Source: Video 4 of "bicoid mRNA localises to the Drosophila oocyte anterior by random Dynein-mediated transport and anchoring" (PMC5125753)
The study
The authors image fluorescently tagged mRNAs in living Drosophila egg chambers to ask how bicoid (bcd) mRNA comes to be concentrated at the anterior of the oocyte. They use particle tracking, photobleaching, photo-conversion, mutants and drugs.

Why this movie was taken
Photobleaching cannot tell newly delivered RNA from RNA that was already localised nearby, so the authors marked only RNA already in place. A stage 9 oocyte expresses a transgenic RNA carrying the bcd 3'UTR and MS2 stem-loops, bound by MS2 coat protein fused to Dendra2 (bcd*Dendra2). Dendra2 is green until photo-converted, then red. A small region of RNA at the oocyte anterior was converted. Coat protein not bound to RNA can also fluoresce. Left panel: unconverted green, converted red. Right panel: converted signal alone, in grey. No drug or mutation is mentioned. Confocal images every 5 min; the printed clock runs from -1 min (before conversion) to 55 min. Scale bar 50 µm.

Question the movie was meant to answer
What happens over about an hour to the RNA that was marked at the anterior?

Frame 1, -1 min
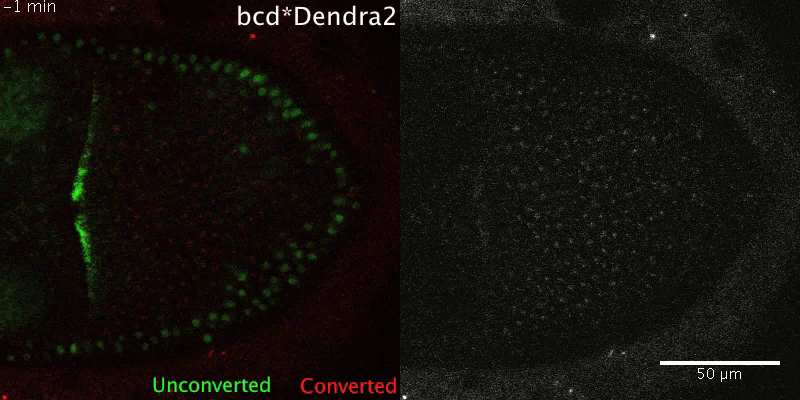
This is a stage 9 egg chamber, in which nurse cells make bcd RNA and pass it through ring canals into the oocyte, while a follicular epithelium encloses them. Other work shows that dynein carries bcd RNA along microtubules, many of which grow from the anterior and lateral cortex, and that its anterior enrichment later provides the embryo's source of Bicoid protein. What keeps the RNA there is the open question: it could be anchored on arrival, or it could keep detaching and be recaptured or replaced by new deliveries. Marking only RNA already in place lets its fate be followed apart from newcomers.

Before conversion, the oocyte has already localised its RNA: unconverted bcd*Dendra2 forms a thin band along the anterior cortex facing the nurse cells, strongest on either side of a central gap and fading toward the lateral corners, with little signal in the ooplasm. The follicle cell nuclei outlining the oocyte, and the diffuse patches in the nurse cells, probably contain mostly coat protein not bound to RNA, so they should not be read as bcd. The converted channel has at most a trace at the anterior; its scattered ooplasmic specks precede conversion and are probably autofluorescent yolk, which sets the baseline for what follows.

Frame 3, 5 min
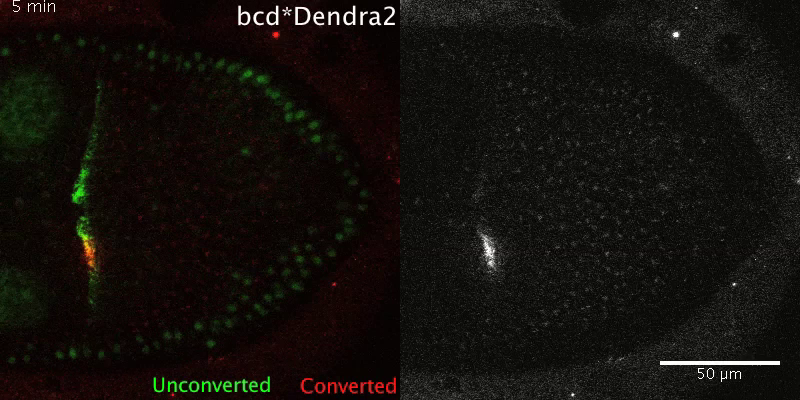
The oocyte has kept most of the marked bcd RNA where it was for the first five minutes. Conversion at 0 min labelled a stretch of the anterior band, roughly 15 µm long, on one side of the central gap. At 5 min this converted RNA still forms a compact patch against the cortex, with similar extent and brightness. Unconverted signal persists within the patch, so conversion was probably partial.

Around the patch a second, mobile pool shows itself: at 0 min a diffuse converted halo reaches roughly 10 µm into the ooplasm and the adjacent nurse cells, and by 5 min it has lost about half its strength. This is what coat protein free of RNA should do, so the patch that remains most likely reports RNA held in slowly moving complexes. Motor-driven RNPs elsewhere average nearly half a micrometre per second (oskar RNA, PMC2585615), fast enough to carry freed RNA far across the oocyte, so wholesale release looks unlikely. Firm anchoring would explain this, but so would detachment with rapid local recapture. The very faint converted signal on the other side of the gap is little more than the trace present before conversion, so it is not evidence of spreading.

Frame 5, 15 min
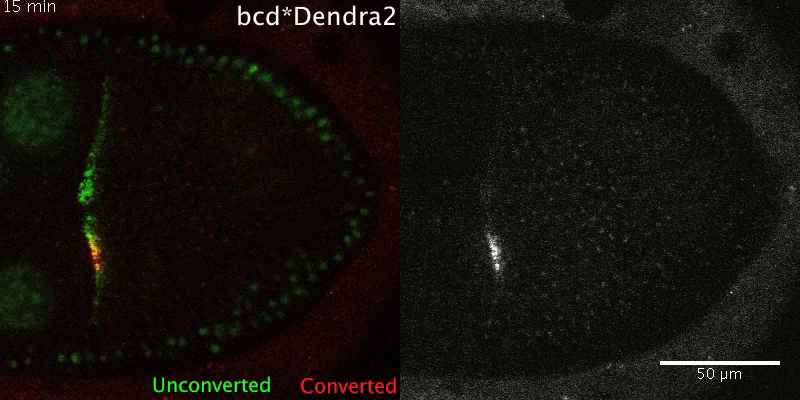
The oocyte still holds the marked bcd RNA at its original stretch of anterior cortex 15 min after conversion. The patch keeps roughly its length and its distance from the central gap, its edge toward the lateral corner having moved by only a micrometre or two, and it stays on the cortex although the whole egg chamber has shifted slightly. The diffuse halo around it has faded further, while the ooplasm shows nothing beyond the specks seen before conversion.

If freed RNA were recaptured at random along the anterior, the patch should be widening and blending into its neighbours. Its persistence therefore favours stable retention, though release and recapture within a micrometre or two would look the same here. The patch now looks thinner and grainier, as does the unconverted band, so a small change of focal plane is a likely cause. The overlap of converted and unconverted RNA looks more balanced, but this comes from weaker converted signal: the unconverted signal in the patch is about what it was at 5 min. It therefore points to refocusing, mild bleaching of converted Dendra2 or slight loss, and gives no sign yet of newly delivered RNA joining the patch.

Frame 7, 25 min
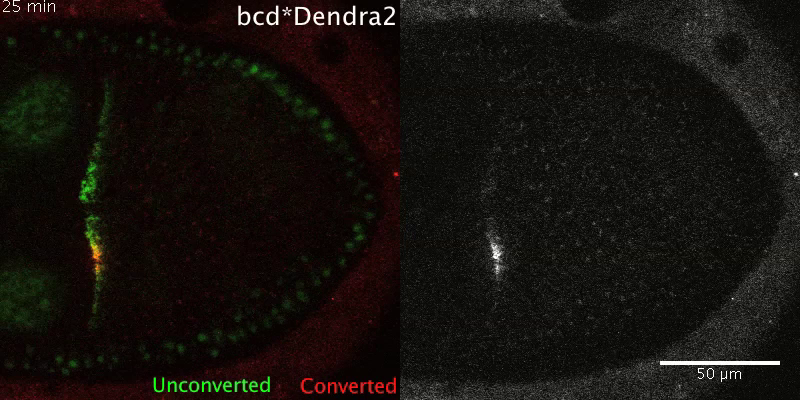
The oocyte still retains the marked bcd RNA on the same stretch of anterior cortex at 25 min. The bright core of converted RNA keeps its position, and no clear converted signal builds up in the ooplasm.

The edges of the patch have softened: the shoulder nearer the gap has dimmed, and faint converted signal now tapers a few micrometres along the cortex both toward the gap and toward the lateral corner. This could be slow local exchange, with some RNPs detaching and rebinding nearby. However, unconverted signal has dimmed on the same gap-side shoulder, and the grainy texture seen at 15 min has blurred, so a shift in focus or in the plane of section could explain much of it. Even if real, spreading this limited over 25 min is far slower than free diffusion or motor-driven transport, so most marked RNA is probably anchored or recaptured very close to where it detached. Unconverted RNA in the patch is up by only about a tenth since 15 min, too little to demonstrate new delivery.

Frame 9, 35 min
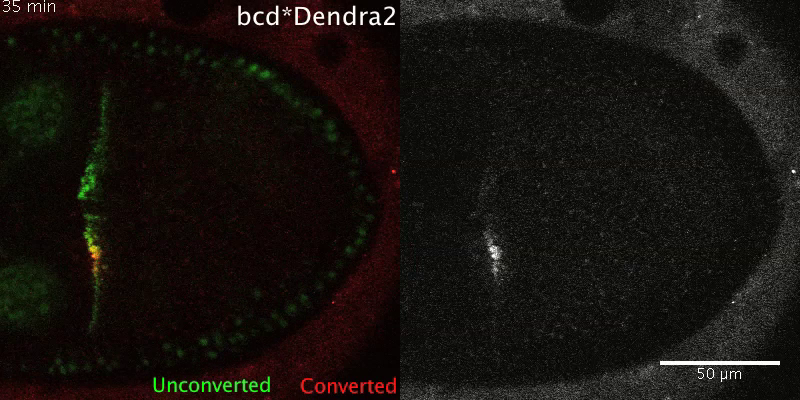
The oocyte still holds most of the marked bcd RNA in place at 35 min. Converted RNA keeps its bright core on the same stretch of anterior cortex, now shorter and more sharply peaked. Its two flanks no longer behave alike: the faint taper toward the gap has receded, while the one toward the lateral corner has strengthened slightly, so that about a tenth of the converted signal now lies more than 5 µm beyond the patch's original edge. A minor fraction of the RNA may therefore be creeping outward along the cortex by local release and rebinding. A tilt of the section or stretching of the anterior surface could also contribute. The ooplasm gains no clear converted signal.

Unconverted RNA now peaks within the converted core itself, where its signal is roughly a quarter higher than at 15 min even though the band across the gap has dimmed a little. New bcd RNPs may be joining RNA already held there, which would let the anterior pool grow by addition rather than turnover. The same band has lost unconverted signal nearer the gap, however, so a shift of unconverted RNA along the cortex or a changed section could produce it too. Retention of most of the RNA is the firm result; the tether remains unseen.

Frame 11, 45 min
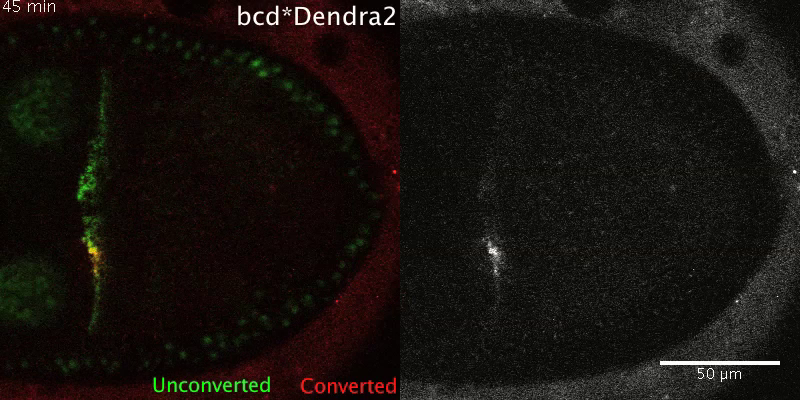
The oocyte still holds most of the marked bcd RNA on its original stretch of anterior cortex at 45 min. The converted core keeps its position, and the faint converted signal trailing toward the lateral corner is no stronger than at 35 min, although it still exceeds what was there just after conversion. Any creeping of marked RNA along the cortex is therefore slow and involves a small fraction. One weak converted spot deep in the ooplasm becomes clear only at 45 min; a lone spot is more likely yolk autofluorescence than released RNA.

Unconverted RNA overlaps the core a little more than at 35 min, and on the other side of the gap the unconverted band reaches slightly nearer the lateral corner. Both fit continued delivery of bcd RNPs that join the RNA already held, without displacing it. The band's texture has changed too, however, so a slightly different optical section could explain them. Retention with so little mixing along the cortex over 45 min makes long-range recycling of most of this RNA unlikely, but it cannot separate a fixed tether from recapture within a micrometre or so.

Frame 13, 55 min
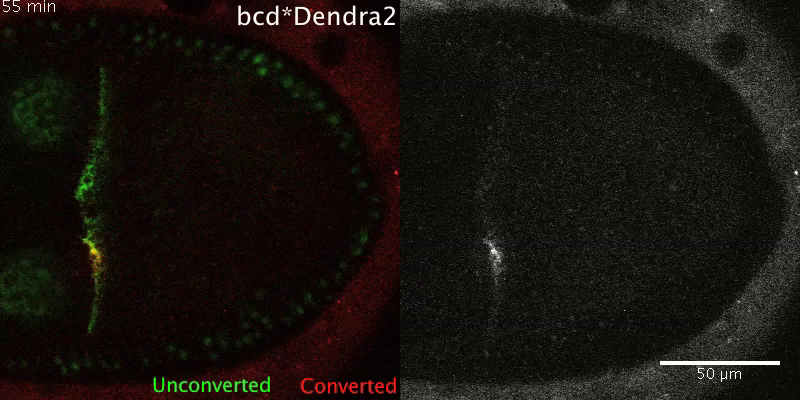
The oocyte ends the movie with most of the marked bcd RNA still on its original stretch of anterior cortex. At 55 min the converted core lies within about 2 µm of where it was marked. The faint signal trailing toward the lateral corner has persisted: relative to the unconverted RNA beside it, it is several times the trace across the gap, so a minor share of the marked RNA, about a tenth, has probably crept along the cortex or been carried outward as the anterior surface stretched. The weak ooplasmic spot noted at 45 min stays in place, brightens at 50 min and has faded by 55 min, which suits yolk passing through focus better than a travelling RNP.

Nearly an hour with so little mixing argues that bcd RNA, once localised here at stage 9, is mostly retained rather than recycled through the ooplasm. The anterior pool could then grow by adding newcomers, although the overlapping unconverted RNA shows no clear further gain. The converted signal along this side of the band is about a quarter lower than at 0 min, close to the fall in the bright unconverted band across the gap, so bleaching and focus could account for it. Slow loss cannot be excluded: the ooplasm's faint background also drifts upward, probably from autofluorescence, by more than enough to hide RNA dispersed through it. Very local detachment and recapture remains possible, and the anchor itself is not visible.

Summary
Nurse cells supply bcd RNA to the oocyte, and other work shows that dynein carries it along microtubules. This movie follows RNA that has already arrived. At -1 min the stage 9 oocyte holds a band of bcd*Dendra2 along its anterior cortex, strongest on either side of a central gap. Conversion at 0 min marks about 15 µm of the band on one side of that gap, together with a diffuse halo, probably free coat protein, that fades over the next 5 to 15 min.

From 5 to 55 min most of the marked RNA stays on this stretch of cortex, its core within about 2 µm of its starting place. Its gap-side shoulder dims, and a faint tail toward the lateral corner strengthens up to about 35 min and persists, holding about a tenth of the converted signal. No clear release into the ooplasm is seen. Converted signal falls by about a quarter over the hour, close to the fall in the bright unconverted band across the gap. Unconverted RNA in the patch rises between 15 and 45 min, without a clear further gain at 55 min. This fits newcomers joining retained RNA, but redistribution along the band, refocusing and bleaching could contribute. The tether is not visible.

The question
RNA marked at the anterior largely stays where it was marked for about an hour. The movie answers this clearly for the position of the core. The converted patch at 15, 25, 45 and 55 min occupies the same cortical stretch, while -1 min shows how little converted signal existed beforehand. Local retention is therefore much better supported than recycling through the ooplasm or rapid mixing along the cortex. In the paper's companion movie of hts RNA, the marked patch loses about 60% of its peak brightness in the same time, against about a quarter here, and spreads along the cortex to both sides, so such spreading would have been seen.

The mechanism is only partly answered. Fixed anchoring and recapture within a micrometre or so would look alike, and the faint tail suggests slow creep of a small fraction or stretching of the surface. Slow loss is also unresolved, because bleaching could mask it and dispersed RNA would be hidden by drift in the ooplasm's background. This is one oocyte and one marked site.

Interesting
The unconverted band across the gap changes from compact at -1 min to a looser, ring-like mesh, beginning by 15 to 25 min and clearest at 45 and 55 min. RNPs may be arranged around cortical membrane folds or vesicles. Confidence is low, since focus matters; z-stacks with membrane and actin markers would test it.

The band reaches about a tenth farther toward the lateral corners by 55 min, while the oocyte's outline also enlarges slightly. The anterior surface may be growing and gaining RNA at its edges. Confidence is low to moderate, because a shifted section would look similar. Volume imaging with several converted marks would separate stretching from addition.

The nurse cells' rounded bright patches, probably nuclei rich in coat protein, look patchier at 55 min than at 15 min. This could reflect changing chromatin exclusion or RNA-bound protein. Confidence is low, given focus; a DNA label and coat protein expressed without the tagged RNA would help.

